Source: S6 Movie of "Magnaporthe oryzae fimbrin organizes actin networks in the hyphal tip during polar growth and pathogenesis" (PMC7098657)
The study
The authors label actin in living hyphae of Magnaporthe oryzae, a filamentous fungus that grows at its tips, and compare the wild-type strain with a mutant lacking the single fimbrin gene, MoFim1, to ask what fimbrin does in growth and infection.

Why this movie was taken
It is a fluorescence recovery after photobleaching (FRAP) test of actin turnover. A laser bleaches a spot and the return of signal is followed. Top panel: Lifeact-GFP in Y34 (wild type). Bottom panel: Lifeact-GFP in Mofim1 (knockout). Green is Lifeact-GFP, a peptide probe that labels the actin cytoskeleton. Per the caption, red arrows mark the actin cytoskeleton at the hyphal tip and a yellow asterisk marks the bleaching point. Imaged on a Zeiss LSM880 Airyscan confocal. 100 frames; the printed clock (min:s) runs from 0 to 01:41.243, about 1 s per frame; the related figure lists times up to 200 s after bleaching, so the exact timing is somewhat unsure. Scale bar 2 µm.

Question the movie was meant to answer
After bleaching, does the actin signal at the hyphal tip return, how fast and how far, and does this differ between wild type and mutant?

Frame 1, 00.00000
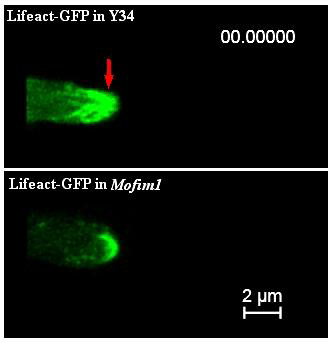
Each hypha grows only at its tip, where secretory vesicles deliver membrane and wall-building enzymes. From other filamentous fungi, formin-nucleated actin cables guide myosin-driven vesicles to the apex, while Arp2/3-nucleated patches just behind it drive endocytosis. Fimbrin cross-links neighbouring filaments and is typically concentrated in those patches, so its loss could change both how actin is arranged and how fast it turns over.

Both tips appear unbleached: each apex still carries its strongest Lifeact-GFP signal and no bleaching mark is present. The wild-type tip holds a dense actin cap, with thick, bundle-like strands running back about 2 µm and converging on the apex. The Mofim1 tip keeps actin polarised, but as a thin crescent against the apical membrane, with only faint specks behind it and no clear strands. That fits poorer bundling without fimbrin, though one hypha per strain, focal plane or probe expression could also contribute to the dimmer signal.

Bleaching will destroy GFP fluorescence at the tip without necessarily removing actin. Recovery then requires unbleached probe to arrive and bind, through new filament assembly, filament movement or exchange of Lifeact itself. Because Lifeact binds and releases actin rapidly, recovery will be an indirect measure of actin turnover.

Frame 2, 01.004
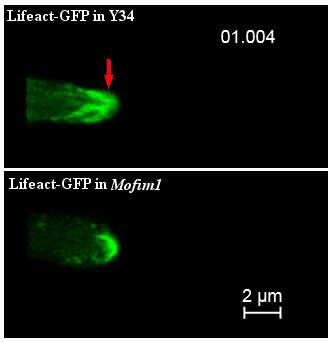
Both hyphae keep their actin polarised at the tip over this second, and neither shows a local bleached spot, so this still looks like the pre-bleach state. The wild-type cap dims as a whole, but its architecture holds: separate strands now stand out, converging on the apex and reaching back along the cortex. Such a stable layout during an even loss of signal argues against the actin itself disassembling. More likely, scanning bleached some GFP or the focus shifted slightly, and the strands show better because the cap is less saturated. If this fading continues, it must be corrected for when judging recovery.

The Mofim1 crescent stays about as bright, with its lower arm a little more extended, while the faint specks behind it change position or intensity. These may be short-lived actin patches, but two frames of weak signal cannot separate turnover from noise. The mutant still lacks wild-type-like strands, consistent with weaker bundling without fimbrin.

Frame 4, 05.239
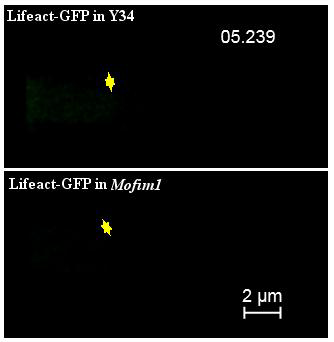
The bleach has removed nearly all fluorescent probe from both tips: the wild-type strands and the Mofim1 crescent, still intact at 02.005, are gone at 05.239. Loss this abrupt and complete most likely reflects destroyed GFP, with filaments remaining unseen, though laser damage to actin cannot be excluded until structure returns.

Darkening reaches through the visible subapical cytoplasm, well beyond the marked point. Either the bleached region was large, or freely diffusing Lifeact-GFP passed through the beam during the roughly 3 s gap. Fresh probe must therefore come largely from farther back in the hypha or from new synthesis. Wild type keeps a faint, diffuse signal, slightly stronger away from the apex, probably unbleached soluble probe; Mofim1 keeps almost none. This is not yet a difference in turnover, because the mutant started dimmer, so recovery must be scaled to each hypha's own baseline.

Before the bleach, several Mofim1 specks persisted near their places, favouring real patches over noise.

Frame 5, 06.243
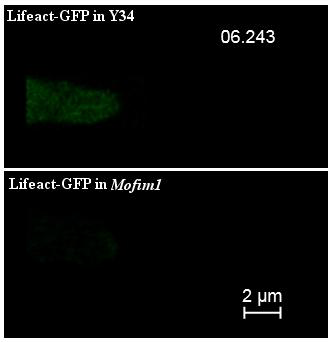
Soluble Lifeact-GFP is refilling the wild-type hypha: within about 1 s of the bleached frame, the visible 5 µm or so, apex included, regains a dim, fairly even signal. A protein this small can probably diffuse several micrometres through cytoplasm in a second, so inflow from the unbleached hypha behind explains this better than new actin assembly. Some GFP may also have recovered from a reversible dark state.

Faint lengthwise streaks already show near the wild-type apex, roughly where strands ran before the bleach. If they persist, fresh probe is rebinding surviving bundles, which would argue against serious laser damage. The dense apical cap has not returned.

Mofim1 regains far less, with a trace of signal along the apical rim where its crescent lay, hinting that binding sites remain there. This early gap mainly concerns how much mobile probe each hypha supplies, so it does not yet show slower actin turnover without fimbrin.

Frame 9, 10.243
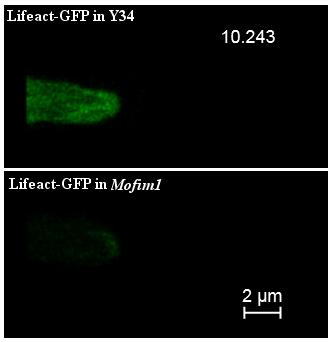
The wild-type hypha has refilled its soluble Lifeact-GFP before its actin has recovered. By about 8–9 s the cytoplasm behind the cap is as bright as it was at 02.005, whereas the apex at 10 s holds only about half its earlier signal. Probe supply is therefore no longer the main limit on the wild-type cap. The tip now gains slightly faster than that cytoplasm, and the faint streaks sharpen into strands that converge on the apex much as before. Because they brighten along their length instead of visibly extending from the apex, probe exchange onto surviving filaments probably contributes and serious laser damage looks unlikely. In Aspergillus nidulans, however, cables can grow at about 0.6 µm per second, and slower when Lifeact is abundant (PMC4860496), so some new assembly could be hidden here.

Mofim1 follows the same course, more dimly: its thin apical crescent re-forms where it lay before, with one arm running back along the cortex and no wild-type-like strands. Actin at the mutant apex can therefore regain probe without fimbrin. Its cytoplasm has regained only about a third of its own earlier signal, so its smaller apical gain may still reflect less available probe, and its fractional recovery remains unresolved.

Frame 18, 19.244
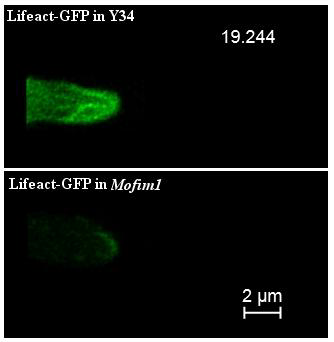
Actin in the wild-type tip is now being remodelled as well as relabelled. Over these 9 s, the strands and apical rim gain signal faster than the cytoplasm behind. An oblique bundle running from the apex toward one flank emerges clearly by about 14 s, then changes its bend and position from frame to frame, ending arched at 19 s. Lifeact typically exchanges within about a second, so refilling alone should brighten bound and soluble probe in similar proportion. The growing contrast therefore suggests added filaments or tighter bundling, making my earlier view that exchange dominates less secure. A bundle drifting into focus could contribute.

The Mofim1 crescent also brightens gradually, most at the apex and along one cortical arm, while the interior gains little. Actin there still accumulates probe without fimbrin, but forms no comparable interior bundle. Both hyphae are still recovering, so neither the plateau nor a strain difference in fractional recovery is established.

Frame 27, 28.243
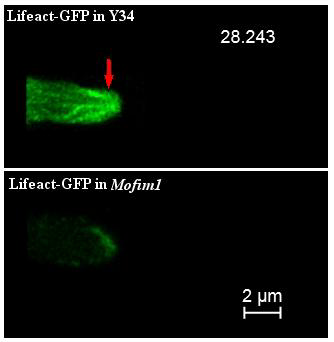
The wild-type hypha is rebuilding its focused apical array. By about 24 s, several strands, including one along the flank opposite the oblique bundle, meet close behind the apex, and by 28 s the apex itself is more densely filled. The cytoplasm farther back brightens only about a tenth, against about a fifth at the tip, so the apical gain more likely reflects added or more tightly gathered filaments than inflow of soluble probe. In other filamentous fungi, formins at the apex or Spitzenkörper nucleate cables, which would explain this convergence. The oblique bundle persists but keeps changing shape, so it is being remodelled, not just relabelled.

In Mofim1, the crescent thickens and extends along one flank, while the interior stays almost empty. The gain is small in absolute terms, but relative to its own signal at 19 s the mutant tip rises by about a quarter to a third, at least as fast as wild type. Fimbrin loss may therefore limit bundling more than the return of cortical actin. Each hypha must still be scaled to its own baseline.

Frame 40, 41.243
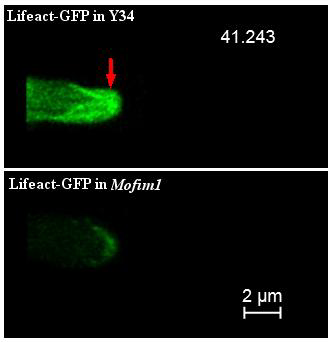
The wild-type hypha is packing actin back into a dense apical cap. The oblique bundle appears to fork at 32–34 s, and its branches then blend with neighbouring strands into a broad mass along that flank. The opposite strand becomes traceable about 0.5 µm farther back by 41 s, and the apex fills in. The cytoplasm between these arms gains little, so soluble inflow still cannot explain the rise. Formin-driven assembly with cross-linking probably contributes, though bundles overlapping or shifting in focus could also hide individual strands. The apex barely advances, so this remodelling does not require fast tip extension over these seconds.

Mofim1 both gains and redistributes its actin signal: the crescent shifts from one flank to wrap the apex, with a faint arm on the other flank, and the tip brightens by roughly 10–20%, about the same fraction as wild type over these seconds. Cortical actin is therefore dynamic without fimbrin and still regaining probe, though its signal remains far below its own start. Since both hyphae gain in proportion, the strains differ here mainly in how the actin is arranged, and no plateau is evident in either.

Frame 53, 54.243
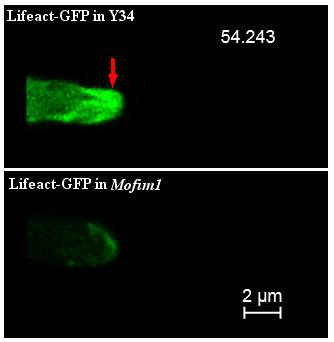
The wild-type hypha keeps concentrating actin at its apex while turning over the strands behind it. The apex becomes its densest region, yet the strand on one flank loses roughly 0.5 µm from its rear end, mostly between about 44 and 48 s, while the opposite flank then resolves from a broad mass into a distinct bundle reaching farther back. Because one strand shortens as its neighbour strengthens, simple refilling with probe cannot explain both. Assembly near the apex with severing or disassembly at older rear ends probably can, though filaments tilting out of focus could mimic shortening. The tip also advances by perhaps 0.1 µm, suggesting slow growth rather than arrest, if stage drift is not responsible.

The Mofim1 tip shows no clear advance. Its crescent narrows and draws out into a more continuous arm along one flank, so cortical actin is still rearranging but not building an array like that in wild type. Its signal rises by a little under a tenth, much as in wild type. Recovery is therefore slowing in both hyphae together, not stalling in the mutant alone.

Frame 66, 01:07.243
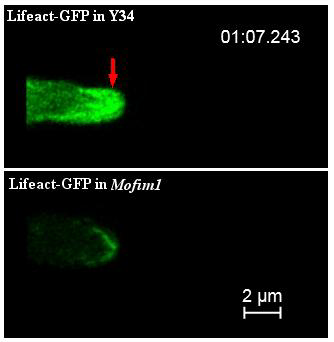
The wild-type hypha has largely rebuilt its converging apical cap about a minute after the bleach. The dim gaps between strands fill in behind the apex, and the flank that held the distinct bundle now carries a broader, more continuous band. The opposite strand stops shortening, so its earlier loss was not the start of wider disassembly. The cap gains only a few percent, so assembly and bundling barely exceed loss here, although a small part of the brightest core is at display saturation and could hide further gain. Any tip advance is too small to separate from drift.

The Mofim1 hypha straightens its crescent's stronger arm into a thin line running back from the apex, apparently just inside the cortex, while a fainter arm strengthens along the other flank. Other cross-linkers probably still support thin bundles without fimbrin. The mutant tip brightens by about 10–15%, proportionally more than wild type, so its actin is still regaining signal as it rearranges and has not yet levelled off.

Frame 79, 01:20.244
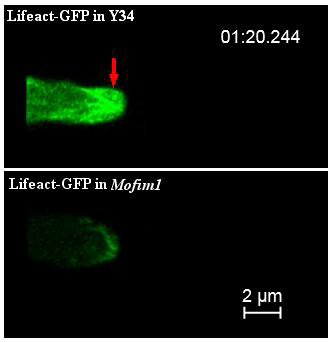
The wild-type hypha now seems to maintain its actin array more than enlarge it. The apical cap stays about equally bright over these 13 s while its strands keep rearranging. By 01:20 an oblique strand stands out, running from one flank to the centre of the apex, and a dimmer gap opens between it and the cortex. Assembly and loss are probably near balance, so a plateau in signal would not mean static filaments. Bundles shifting in focus could also produce the gap, and display saturation still limits judgement of the brightest core.

The Mofim1 hypha loses the straight line described at 01:07: it bows by about 01:14, then becomes a broader, softer crescent around the apex, with a faint patch farther back on the same flank. Any thin bundle there was therefore short-lived, perhaps because filaments are poorly held together without fimbrin. Its overall signal now stops rising, at about the same time as wild type's, with the tip still at slightly under half its own pre-bleach brightness. A low plateau is likely, though scanning losses could contribute.

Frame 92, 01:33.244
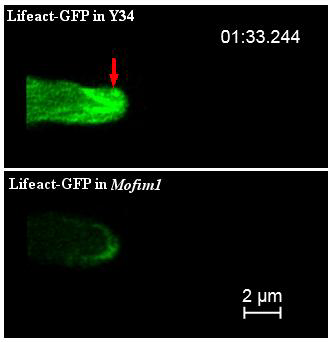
The wild-type hypha keeps its apical cap at about the same brightness while its strands merge and separate again, supporting balanced assembly and loss rather than a static array. The oblique strand blends into a compact mass by about 01:24, then separate strands reappear from about 01:29. By 01:33 a thick oblique bundle and strands from the opposite flank meet at the apex, with thin streaks running farther back. Bundles probably form and loosen within seconds as cables are renewed from the apex, though strands crossing in depth could look the same. The tip sits perhaps 0.1 µm farther forward, compatible with slow growth or drift.

The Mofim1 hypha shifts its cortical actin without clearly gaining any. Its crescent turns patchy around 01:24, then becomes a smoother curve weighted toward the opposite flank, while the subapical patch fades. Actin there still moves or turns over without fimbrin, so its low signal does not mean immobile filaments. A low plateau still fits, but scanning losses remain uncorrected.

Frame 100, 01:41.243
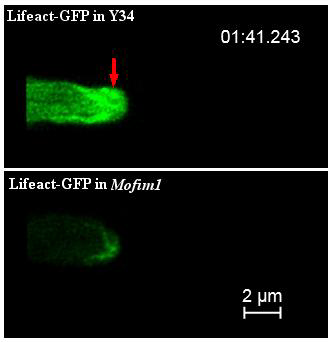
The wild-type hypha ends the recording with its apical actin rebuilt but still turning over. The thick oblique bundle keeps its place until about 01:40, then spreads into a broader mass by 01:41, while the opposite flank gathers a cortical strand reaching back from the cap. Overall brightness and tip position barely change, so bundles probably loosen and re-form at near-balanced assembly and loss, though focus shifts could contribute.

The Mofim1 hypha draws its smooth curve into a compact focus on one side of the apex. One arm shortens and moves slightly inside the cortex, while the other persists along its flank. Actin stays mobile without fimbrin, but its signal still does not rise.

Probe therefore returns to both tips, but to different extents: the wild-type apex ends at or above its own pre-bleach brightness, whereas the Mofim1 apex ends at slightly under half. The mutant's dimmer start alone cannot explain that. However, the cytoplasm behind the mutant tip has also regained only about 60% of its signal, while wild-type cytoplasm has overshot its own. The gap could thus reflect probe supply as well as fewer filaments, and separating these needs corrected curves from many hyphae.

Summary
A hyphal tip keeps a polarised actin array, which in other fungi directs vesicle delivery and endocytosis there. Before the bleach, the wild-type tip holds a dense cap with converging strands, and the Mofim1 tip a thin crescent. By 05.239 both have lost nearly all Lifeact-GFP signal. Wild-type cytoplasm then refills first, reaching its 02.005 level by about 8–9 s, when the apex is still less than half recovered. By 10 s strands reappear in wild type and a faint crescent in Mofim1, so some filaments probably survived.

From 14 to 41 s, wild-type strands brighten, bend and converge faster than the cytoplasm fills, suggesting assembly and bundling beyond simple relabelling. The Mofim1 crescent brightens by similar proportions from its much lower level. Both hyphae level off at about 01:07. Afterwards wild-type strands merge and separate at steady brightness, so assembly and loss probably balance. Mofim1 actin forms one brief thin line and moves to the other flank, so it remains mobile, but it never builds a wild-type-like array.

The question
The movie answers how far better than how fast. Signal returns in both tips: the wild-type apex reaches or exceeds its pre-bleach brightness, while the Mofim1 apex stops at slightly under half. Half of each hypha's own recovery takes about 8–14 s in wild type and 11–15 s in Mofim1, depending on the region measured, so any difference in rate is small.

The difference in extent is not yet a difference in actin turnover. Cytoplasm behind the Mofim1 tip regains only about 60% of its signal, while wild-type cytoplasm overshoots. Scaled to that cytoplasm, both tips recover about three quarters of their starting contrast, so probe supply could explain much of the gap. Clipped wild-type signal at 00.00000, weak mutant signal, focus and one hypha per strain limit this comparison, and Lifeact exchange is not actin turnover itself.

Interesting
1. The wild-type tip ends roughly 0.4 µm ahead of its start, mostly after 28 s, and blunter; Mofim1 barely moves. That is about 0.3 µm per minute, against about 1.3 in the unbleached wild-type hypha of S4 Movie, so bleaching may have slowed growth. In Neurospora, endocytic fimbrin patches move into the apical dome when polarity lapses (PMC3365027), so part of the rebuilt cap could be relocated patches. Confidence is low, because drift or focus could contribute. Test: track bleached and mock-bleached tips against wall marks with a patch marker.

2. Wild-type cytoplasm behind the cap ends at about 1.5 times its brightness at 00.00000. Recovery alone cannot exceed the baseline, so actin or probe may have redistributed, perhaps after laser stress, or focus changed. I am sure of the rise, not its cause. Test: z-stacks with a soluble red protein as reference, plus mock-bleached hyphae.

3. From about 01:00 the Mofim1 crescent moves across the apex, fading on one flank, gaining on the other and ending as an off-centre focus. In S4 Movie a mutant hypha likewise gathers actin at one side of its swollen tip before a new outgrowth forms there. Without fimbrin, the growth site may be poorly anchored; this is a guess. Test: film a Spitzenkörper or formin marker with actin in wild type, Mofim1 and a complemented strain, and measure growth direction.

